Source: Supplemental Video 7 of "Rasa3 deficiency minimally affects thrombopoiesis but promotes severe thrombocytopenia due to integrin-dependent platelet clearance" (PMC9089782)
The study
Rasa3 is a protein that switches off the small GTPase Rap1, a regulator of platelet integrins. Mice with mutant Rasa3 have very few circulating platelets. The authors ask whether platelet production or platelet survival is affected, and in which organs platelets are removed.

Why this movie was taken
It is the control in a pair of liver recordings; the partner movie uses Rasa3-mutant (hlb) platelets. EGFP-expressing platelets from donors with normal Rasa3 and one copy of CalDAG-GEFI (R3+/+ Cdg1+/-, "C") were transfused into a wild-type mouse. The exposed liver of the anaesthetised recipient was filmed 18-24 h later by confocal intravital microscopy. Green: transfused platelets (EGFP). Red: Kupffer cells, the resident liver macrophages (injected anti-F4/80 antibody). The video legend does not say whether this recipient had been splenectomised or sham-operated. Single panel; about 2.55 s per frame, printed clock 00:00 to 04:57 (min:s). Scale bar 20 µm.

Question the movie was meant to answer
How do transfused control platelets behave in the liver, and do they stop, where, and for how long?

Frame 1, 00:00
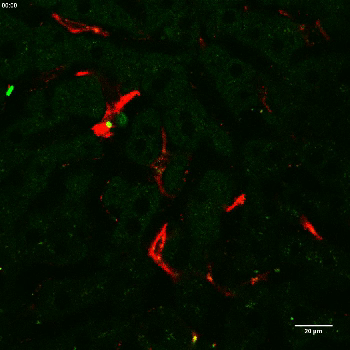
The liver sinusoids are low-pressure capillaries between plates of hepatocytes, and Kupffer cells sit in them, touching the passing blood. Here the hepatocytes show only as faint, probably autofluorescent bodies with dark nuclei. The dark channels between them are sinusoids, and F4/80-labelled Kupffer cells lie along them as stretched or branched cells.

In a platelet, CalDAG-GEFI switches Rap1 on and Rasa3 switches it off, which keeps integrins inactive while the platelet circulates. These donor platelets have normal Rasa3, so most should pass without sticking. In other work, Kupffer cells take up desialylated platelets through lectins such as CLEC4F (PMC8564511); how much the hepatocyte Ashwell-Morell receptor adds is debated (PMC10551749). The recording sets the baseline for how often, where and for how long normal platelets stop.

At 18-24 h after transfusion, few EGFP-bright objects are in the plane. One platelet-sized spot, about 3 µm across, overlaps a large Kupffer cell, so it may be bound, engulfed or just passing. A longer bright object lies at the far left; it could be one platelet smeared by motion during the scan, or two together. The dim round body beside the large Kupffer cell, about 6 µm wide, is too big for a typical single platelet and may be another blood cell. Small mixed-signal specks could be platelet remnants or autofluorescent granules. One frame cannot separate arrest from transit.

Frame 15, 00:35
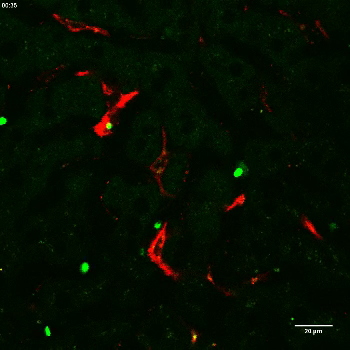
Most control platelets are passing through the sinusoids without arresting. Bright EGFP-positive bodies appear mainly in the dark channels, and nearly all are gone or elsewhere within seconds. The elongated body at the far left and the dim round body beside the large Kupffer cell have both left, so neither was captured. Later platelets reuse the same channels, but sampling every 2.55 s is too coarse to follow one platelet reliably or measure its speed.

The exception is the small EGFP spot on the large Kupffer cell, which stays with that cell throughout the 35 s; my "just passing" option is now unlikely. It predates the recording, so its true dwell time is unknown, and it could be a bound platelet, an engulfed one or older EGFP-positive remains. The macrophage's upper process becomes more distinct from about 00:22, through either movement or a small focus change.

Another platelet now lies at the tip of the V-shaped Kupffer cell; whether it stops there is still open.

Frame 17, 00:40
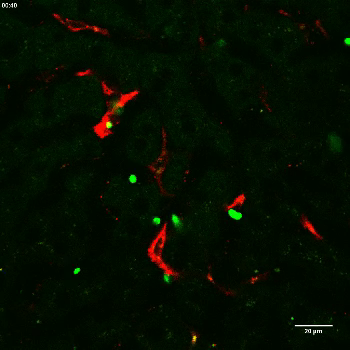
Some control platelets now seem to slow beside Kupffer cells, but none is clearly captured. An EGFP-bright platelet stays within about 3 µm of the V-shaped cell's tip in all three frames. It touches the tip at 00:38 and is separated from it again by 00:40, so a loose tether or a slow eddy fits better than firm adhesion, though successive platelets could also pass through the same spot.

At the short Kupffer cell to its right, platelets lie just upstream at 00:35, against its upper end at 00:38 and beyond its lower end at 00:40. If these are the same platelets, they moved only about 4–5 µm/s, perhaps through brief contacts or a narrow lumen. The final body, about 7 µm long, could be two platelets together or one smeared by motion.

The spot on the large Kupffer cell persists. A fainter body now overlaps that cell's middle, probably an out-of-focus platelet, and one frame cannot show binding.

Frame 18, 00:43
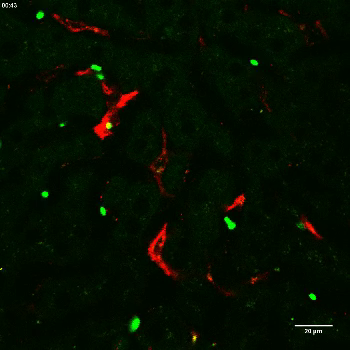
Control platelets keep washing past Kupffer cells, and the contacts near the V-shaped cell prove brief. The platelets on either side of its tip and the one under its lower end have all gone within one 2.55 s frame. This favours a weak tether, an eddy or successive passers-by over firm, integrin-supported adhesion. The faint body over the middle of the large Kupffer cell has also gone, so it was not held there.

The slower case is below the short Kupffer cell. A similar elongated body is still there, now turned, with one end narrower and a gap of about 3 µm from the macrophage. If it is the same body, it shifted only about 5 µm, and its persistence makes two platelets together likelier than motion smear. It could be loosely held by endothelium or an unseen process, or delayed by slow flow.

Two platelets now lie at the large cell's upper process; whether they stop is open. The long-lived spot on that cell remains.

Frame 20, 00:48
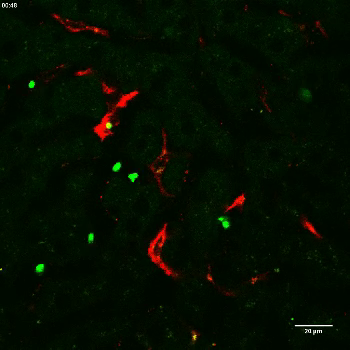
A pair of control platelets is apparently lingering in a sinusoid without being taken up. The body below the short Kupffer cell has now stayed within a few micrometres for about 8 s, since 00:40. It is compact at 00:45, and by 00:48 it resolves into a small and a larger lobe, which strengthens the two-platelet reading, though a deformed platelet remains possible. Its turning and shifting, still separated from the labelled macrophage in this plane, suggest a loose tether to endothelium or locally slow flow rather than firm adhesion.

The large Kupffer cell does not hold its visitors. The two platelets at its upper process are gone by 00:45, when an elongated body crosses the cell's middle, and that too is gone by 00:48. Two platelets then lie in the channel beyond. If these are the same pair, they travelled at roughly 8 and then 12–14 µm/s, but identity is unproven. Only the older spot remains on this cell, now for 48 s.

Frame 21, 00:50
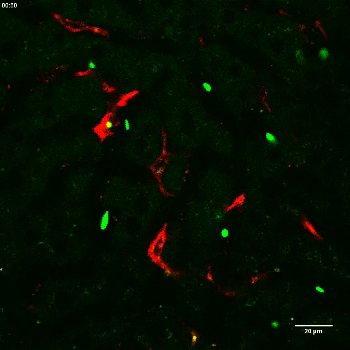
The lingering pair is apparently coming apart, which favours two weakly associated platelets over one deformed one. Below the short Kupffer cell, a compact platelet now lies about 4–5 µm beyond the larger lobe's last position, while a much fainter spot remains near the macrophage's lower tip, roughly 9 µm behind it. If these are the same two, the larger platelet is drifting off at only about 2 µm/s while the smaller stays back, perhaps leaving the focal plane. A newly arrived platelet could explain the same picture. Nothing suggests uptake.

Elsewhere, the sinusoids exchange their platelets within one frame. The two in the channel beyond the large Kupffer cell are gone, and others appear in channels to the right. A slender platelet beside the large Kupffer cell, probably a disc seen edge-on, does not touch it in this plane. Another meets a small Kupffer cell profile upstream of it, but one frame cannot show arrest. The large cell still holds only its original spot, now for 50 s.

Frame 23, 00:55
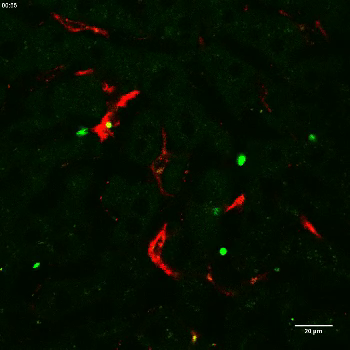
The lingering pair has probably separated, and the new-arrival alternative is now less likely. The compact platelet below the short Kupffer cell can be followed through both intervals. It moves only about 2 µm by 00:53, then about 8 µm by 00:55, still well below the speed of platelets that vanish between frames. This uneven drift fits a weak tether letting go or flow resuming in a sluggish branch. The fainter body stays about 5 µm from the macrophage's tip, shifting less than 3 µm the other way, so the gap between them grows to about 21 µm. It may be a platelet held out of focus, but neither is visibly taken up.

The platelet at the small Kupffer profile has gone by 00:53, so it did not arrest. The slender one beside the large Kupffer cell apparently turns, then is gone by 00:55. The elongated platelet now off that macrophage's far side could be the same one or another. The older spot on the large cell remains at 55 s, outlasting all these contacts.

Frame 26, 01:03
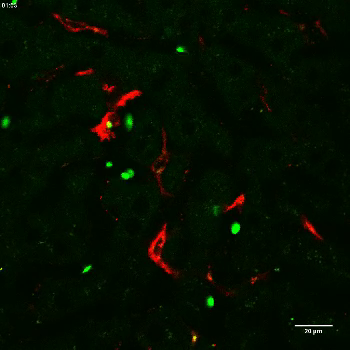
Two bright bodies are drifting in file through the channel beside the short Kupffer cell, and both slow as they go. The leading platelet, from the separated pair, covers about 13, 8 and 5 µm in successive intervals. It passes against a small F4/80-positive process at 00:58 without stopping. The follower, about 5–6 µm across and perhaps two platelets together, meets the macrophage's upper end at 00:58, lies beside its lower end at 01:00 and is clear of it by 01:03, with steps of about 14, 13 and 8 µm. Slowing at two separate places points to falling flow in this branch, so the weak tether I suggested for the earlier pair now seems less necessary.

The faint body near that cell's tip behaves differently. It stays put while these two go by, now for about 13 s since 00:50, and is probably a platelet held slightly out of focus, with no visible uptake. Visitors to the large Kupffer cell still change between frames, while its original spot persists at 63 s.

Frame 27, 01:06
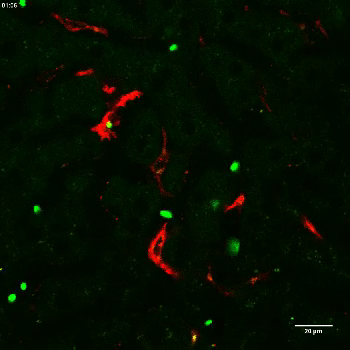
Flow in the branch beside the short Kupffer cell is apparently fluctuating. The leading platelet, which had slowed to a 5 µm step, probably moves about 11 µm this time, and the follower about 10 µm after its 8 µm step. My reading of falling flow in this branch therefore no longer holds; unsteady flow fits better, as one would expect if blood cells briefly impede narrow sinusoids. The follower turns dim and broad, probably because it is leaving the focal plane rather than being degraded. Another platelet now approaches along the same channel, about 15 µm short of the macrophage.

The faint body near that cell's tip persists at about 15 s but shifts roughly 3 µm away, so any hold is loose. The platelets beside and beyond the large Kupffer cell have gone, leaving only its original spot, now at 66 s. A new platelet lies about 2 µm off the V-shaped cell's tip, with no visible contact.

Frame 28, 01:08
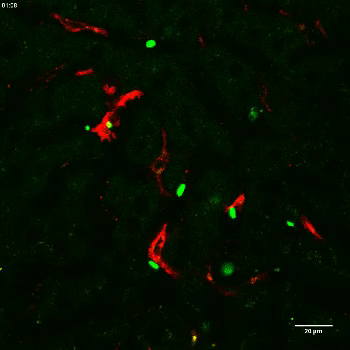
The next platelet in the branch beside the short Kupffer cell has apparently reached the macrophage and now lies against its lower edge. If it is the one seen approaching at 01:06, it covered about 24 µm, or nearly 10 µm/s. The pair ahead moves more slowly: the follower, still dim and now round, advances about 12 µm, while the leader has probably shifted only 2–3 µm and faded out of focus. These unequal steps fit unsteady flow, with local differences along the branch. The faint body beside the macrophage has dimmed and has crept about 8 µm from where it appeared at 00:50, against the direction of the platelets in the branch. It is probably sinking out of the plane in sluggish blood rather than being held at one site.

The platelet off the V-shaped cell's tip did not stay. Another now touches the outer side of that cell's bend, and a small one lies at the edge of the large Kupffer cell; these may be captures or passing contacts. The large cell's original spot persists at 68 s, and no new uptake is visible.

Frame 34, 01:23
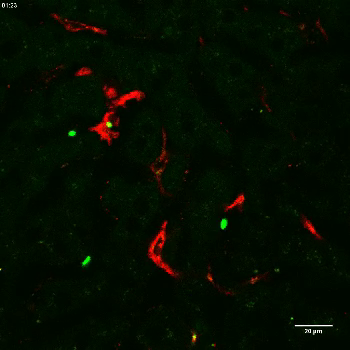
The faint platelet near the short Kupffer cell has apparently moved on. From 01:08 to 01:18 it hovers within about 2 µm, nearly out of focus, then sharpens as it shifts about 5 µm by 01:21 and 7 µm more by 01:23, leaving its old site empty. If it is the body first seen at 00:50, it was delayed for about 28 s, drifting back and out of focus before returning. Stagnant flow in a sinusoid that slants through the plane explains this at least as well as a loose tether; a newcomer is also possible.

The possible captures at 01:08 were passing contacts. The platelet against the short Kupffer cell leaves by 01:11, moving on at about 4–7 µm/s, and the follower ahead brightens again at 01:13, confirming that it had only left focus. Platelets touch the V-shaped cell at different sites until 01:16, but none remains by 01:18. Another slows at the end of the elongated Kupffer cell upstream of the large one, then dims over it and disappears, probably out of plane, though uptake is not excluded. The large cell loses its visitor by 01:11 and keeps only its original spot, now at 83 s.

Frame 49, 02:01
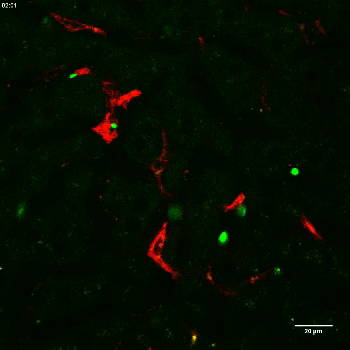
The long-lived spot on the large Kupffer cell is the only contact that outlasts this interval, now for 121 s. By 01:56 the macrophage has changed outline: its upper lobe thins out and a gap in its body fills. Meanwhile the spot shifts about 2–3 µm, into a notch at the cell's edge, where it overlaps F4/80 less. The other macrophages keep their outlines, so process movement is likelier than a focus change. A surface-held platelet is now somewhat more plausible, though a compartment inside the cell is not excluded.

Elsewhere platelets creep without being captured. The platelet that left the short Kupffer cell drifts on at about 2–5 µm/s, crossing a thin F4/80-positive process. A second faint body appears at the same starting site by 01:28, sharpens and follows the same path. That site is therefore probably where platelets rise into the plane from a deeper sinusoid, which weakens the idea of a hold there. The newcomer touches the macrophage's lower end from 01:36 to 01:41, moves about 14 µm downstream by 01:49 and 4 µm more by 01:56, then drifts back about 5 µm by 02:01, so local flow has stalled there. A fainter platelet at that macrophage's side and a bright one touching the small Kupffer profile are new contacts of unknown duration.

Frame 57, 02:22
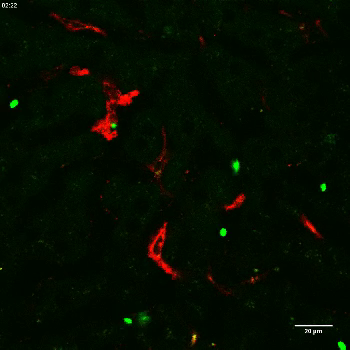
Blood in the branch beside the short Kupffer cell apparently flows backward for several seconds and brings a platelet to that macrophage. The stalled body downstream moves back about 7 µm by 02:04 and 6 µm more by 02:07, when it meets the macrophage's lower tip. A fainter platelet beside the same cell also turns, moving back about 14 µm from 02:01 to 02:09 and then forward about 9 µm by 02:12. Two platelets reversing together fit backflow better than chance replacement. The first stays at the tip through 02:14, at least 7 s, narrowing to a point away from the cell, as a tethered platelet might under flow. One still touches the tip at 02:17, and none does by 02:19. The compact platelet about 11 µm away at 02:22 may be the same one released.

Another platelet, further right, creeps about 17 µm in 21 s (0.8 µm/s), with no F4/80 contact for most of its path. Weak endothelial contact or a very sluggish branch could explain this.

The contact at the small Kupffer profile had ended by 02:04, and visits beside the V-shaped cell are equally brief. The large cell's spot persists at 141 s; faint F4/80 fills the notch above it, but the spot itself is not more covered than at 02:01.

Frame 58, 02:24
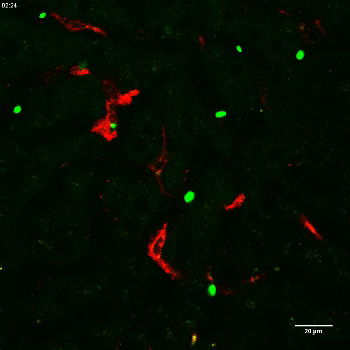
Flow is still clearing control platelets from the sinusoids, including ones that had been moving slowly. The platelet near the short Kupffer cell has left its place, and one now lies about 30 µm downstream, in a gap along the thin F4/80-positive process. If it is the same platelet, it moved at about 12 µm/s after its stall and reversal, which fits flow resuming in this unsteady branch. Whether it stops at the process is open. The creeping platelet further right has also gone, arguing against firm endothelial adhesion there, though it could have left the plane.

The far-left platelet may be another slow one, shifting only about 4 µm with no labelled macrophage beside it. A dim, probably out-of-focus body overlaps the upper edge of the small Kupffer profile, a possible new contact.

The large cell's spot persists at 144 s, still in its notch at the margin, with an F4/80-poor gap just below it and no sign of engulfment.

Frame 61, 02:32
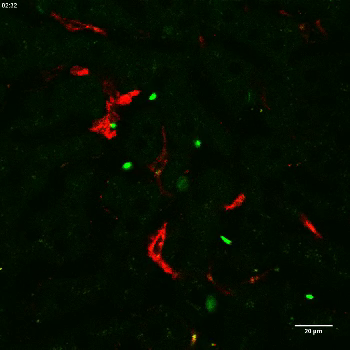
The sinusoids have renewed almost all their control platelets in under 8 s, and every open contact from 02:24 ended without arrest. The platelet in the gap along the thin F4/80-positive process is gone by 02:27, as are the slow far-left one and the faint body at the small Kupffer profile. The far-left platelet was thus at most delayed, with no sign of firm adhesion.

At 02:27 a new platelet lies a few micrometres below the short Kupffer cell and is gone by 02:29, so that macrophage did not hold it. A slender one, probably a disc seen edge-on, is farther along the same branch at 02:32. One platelet left of that branch may have moved about 14 µm from 02:29 to 02:32, roughly 5–6 µm/s, though identity is unproven. The broad, dim bodies are probably platelets out of focus.

The large Kupffer cell's spot stays put, now for 152 s. Small changes in F4/80 around it show neither engulfment nor release.

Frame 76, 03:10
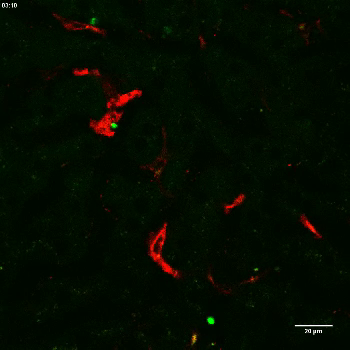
Control platelets keep passing through without lasting capture, while the large Kupffer cell rearranges around the one object it retains. That spot holds its place and brightness at 190 s. Meanwhile F4/80 fills in beside it and thins between the cell's body and upper arm, probably through membrane or process movement. The spot still sits at the margin, so this shows neither engulfment nor digestion. Other platelets meet the same cell over its arm at 02:34, over its middle at 02:42, beside the spot at 02:55 and at its far margin at 03:05; each has gone by the next frame. The small Kupffer profile also lengthens toward the large cell from about 03:02, though a slight focus change could contribute.

A platelet touches the V-shaped cell at 02:37 and is gone by 02:40; a faint one at the small profile at 02:57 is gone by 03:00. In the channel leading to the elongated Kupffer cell, one platelet rests against a small F4/80-positive profile from 02:50 to 02:55. It then apparently moves on in uneven steps of about 15, 2, 4 and 11 µm by 03:05, which fits a brief tether and unsteady flow. It may be the one now against the elongated macrophage, a contact of unknown duration. Platelets seen at nearly the same place far from any labelled macrophage at 03:02 and 03:10 are probably separate passers-by, since that place is empty in between.

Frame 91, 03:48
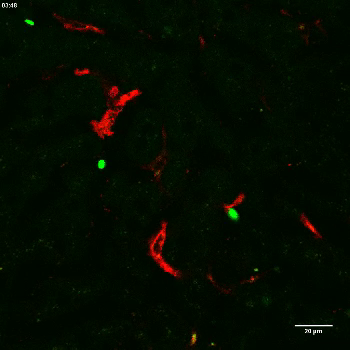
The large Kupffer cell has apparently released the one object it held throughout the recording. The small spot is still bright at its margin at 03:20, at least 200 s of contact, and is gone by 03:23 without prior fading, while the cell body stays in focus. Such abrupt loss fits detachment of a surface-bound platelet better than digestion, so the engulfed-platelet and old-remains readings weaken; movement out of plane is not excluded. A small, slender platelet about 20 µm away at 03:23 could be the released one, but identity is unproven.

The macrophage then fills the vacated edge with F4/80-positive membrane. Beside its upper arm, a streak already visible at 03:18, before the spot goes, grows into a rounded, roughly 5 µm lobe by 03:35–03:48, probably a ruffle or process, with no EGFP inside. The cell built and lost a lobe in the same place earlier while it still held the spot, so the lobe need not follow from the release.

The contact at the elongated Kupffer cell has ended by 03:15. Platelets touch the V-shaped cell at changing sites from 03:25 to 03:33, and none remains by 03:35. One on the elongated cell at 03:40–03:43 apparently shifts along it by 03:46 and is gone by 03:48. A 6–7 µm body, perhaps two platelets, now touches the short Kupffer cell; its dwell time is open.

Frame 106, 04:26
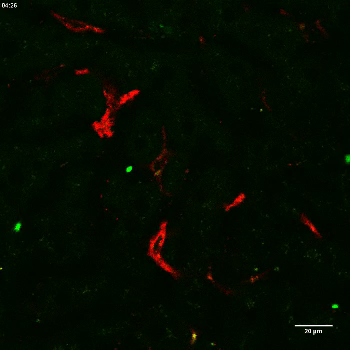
Control platelets still pass the Kupffer cells without arrest, and the slowest one now creeps away from a macrophage. A dim EGFP-positive body appears at 04:06 beside the weakly labelled cell between the large and V-shaped Kupffer cells. It brightens as it probably enters the focal plane, then shifts only about 7 µm by 04:26 (0.4 µm/s), in small steps that can be followed through every frame, so it is very probably one platelet. Another nearby comes and goes meanwhile, so a loose endothelial tether or a sluggish side branch could delay it.

The body on the short Kupffer cell is gone by 03:51, a contact of only seconds. Another lies just below that cell at 04:08 and is gone by 04:11. One touching the large cell's upper arm at 04:19 overlies it at 04:21 and is gone by 04:24.

The large cell's original spot has not returned for about a minute, which supports release over a brief focus excursion. The cell's rounded lobe has collapsed into a thinner, diffuse process, so it was probably a transient ruffle.

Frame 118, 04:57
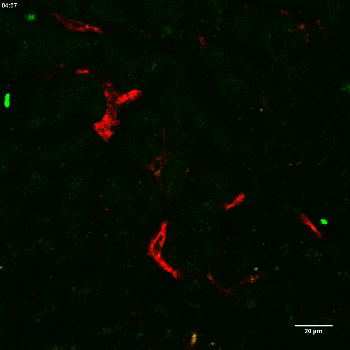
Control platelets end the recording as they began it, touching Kupffer cells for seconds and moving on. The creeping platelet beside the weakly labelled cell moves about 2 µm more by 04:31. At 04:34 its place is empty and a platelet in focus lies about 11 µm farther on, probably the same one let go; by 04:36 it too has left. It was thus delayed for at least 25 s rather than firmly arrested. A platelet at the tip of the large cell's upper arm at 04:31 leaves within one frame.

The short Kupffer cell apparently slows one visitor: an EGFP-positive body overlaps it at 04:36 and 04:39, lies at its lower end at 04:41 and has left by 04:44. The platelet about 16 µm beyond at 04:47 may be the same one or a newcomer. Broad, out-of-focus bodies lie by the V-shaped cell's lower end at 04:41 and 04:47, but that place is empty at 04:44, so these are probably separate passages.

The large cell remodels its lower margin, but its original spot has been absent for over 90 s, further supporting release. In this plane, normal Rasa3 platelets show passage, local slowing and brief contacts, with one object held for over three minutes and no demonstrated uptake. Only the mutant recording can show whether losing Rasa3 function changes this.

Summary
Liver sinusoids carry platelets slowly past Kupffer cells, which can bind and clear those they recognise. In a platelet, Rasa3 switches Rap1 off, which helps keep integrins inactive. Throughout 00:00–04:57, most normal-Rasa3 platelets passed along the sinusoids: about nine in ten bright bodies had none within 4 µm of their position one 2.55 s frame later. Some touched Kupffer cells for seconds and left, as at the short and V-shaped cells around 01:08–01:18.

Others crept or stalled. An apparent pair lingered near the short Kupffer cell and probably separated (00:40–00:55). A faint body crept back nearby for about 28 s (00:50–01:18), and a second emerged at the same site (01:28–01:36), probably from a deeper sinusoid. Flow in that branch apparently reversed and carried a platelet to the cell's tip (02:01–02:14). One small EGFP spot stayed on the large Kupffer cell from the start to at least 03:20. It was gone by 03:23, probably released, and that cell kept reshaping its processes. No platelet was seen being engulfed.

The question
Control platelets mostly keep moving. When they stop, it is usually for seconds, against Kupffer cells or in sinusoids with no labelled macrophage beside them; the longest delays, in sinusoids rather than on a macrophage, lasted roughly 20–30 s. The exception is the spot on the large Kupffer cell, held for at least 200 s (00:00, 00:50, 01:08 and 02:32 show it; 04:57 shows it gone).

The movie answers partly. Passage and brief contact are clear, but coarse sampling and a single plane leave identities, speeds and true dwell times uncertain. The spot could have been a platelet or older remains. In the partner recording, four EGFP bodies stay on or beside Kupffer cells for its whole length, so such long holds are readily seen when present. One field of each still cannot give a clearance rate or prove what Rasa3 loss changes.

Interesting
1. The large Kupffer cell lost its spot abruptly, without prior fading. A roughly 5 µm lobe rose on the same cell (from 03:18, full by 03:35–03:48) and collapsed by 04:26. The lobe began before the loss, and a similar one had grown and faded in the same place while the spot was held (00:22–01:56), so release and lobe are probably independent. Release is moderately likely. Fast z-stacks with a platelet surface label accessible only outside the cell would separate binding from uptake.

2. Platelets in the branch beside the short Kupffer cell moved unevenly, and two of them turned back at about the same time (02:01–02:09). Passing leukocytes, or Kupffer cells narrowing the lumen, could make flow unsteady. I am fairly sure of the unsteadiness and moderately sure of the reversal. Faster imaging with plasma dye and leukocyte label would test it.

3. A mixed-signal body near the lower edge of the field stays fixed from 00:00 to 04:57. It could be a platelet remnant inside a macrophage, so earlier uptake is not excluded, or autofluorescence. Confidence is low. Imaging before transfusion, spectral imaging and a lysosome marker would distinguish these.

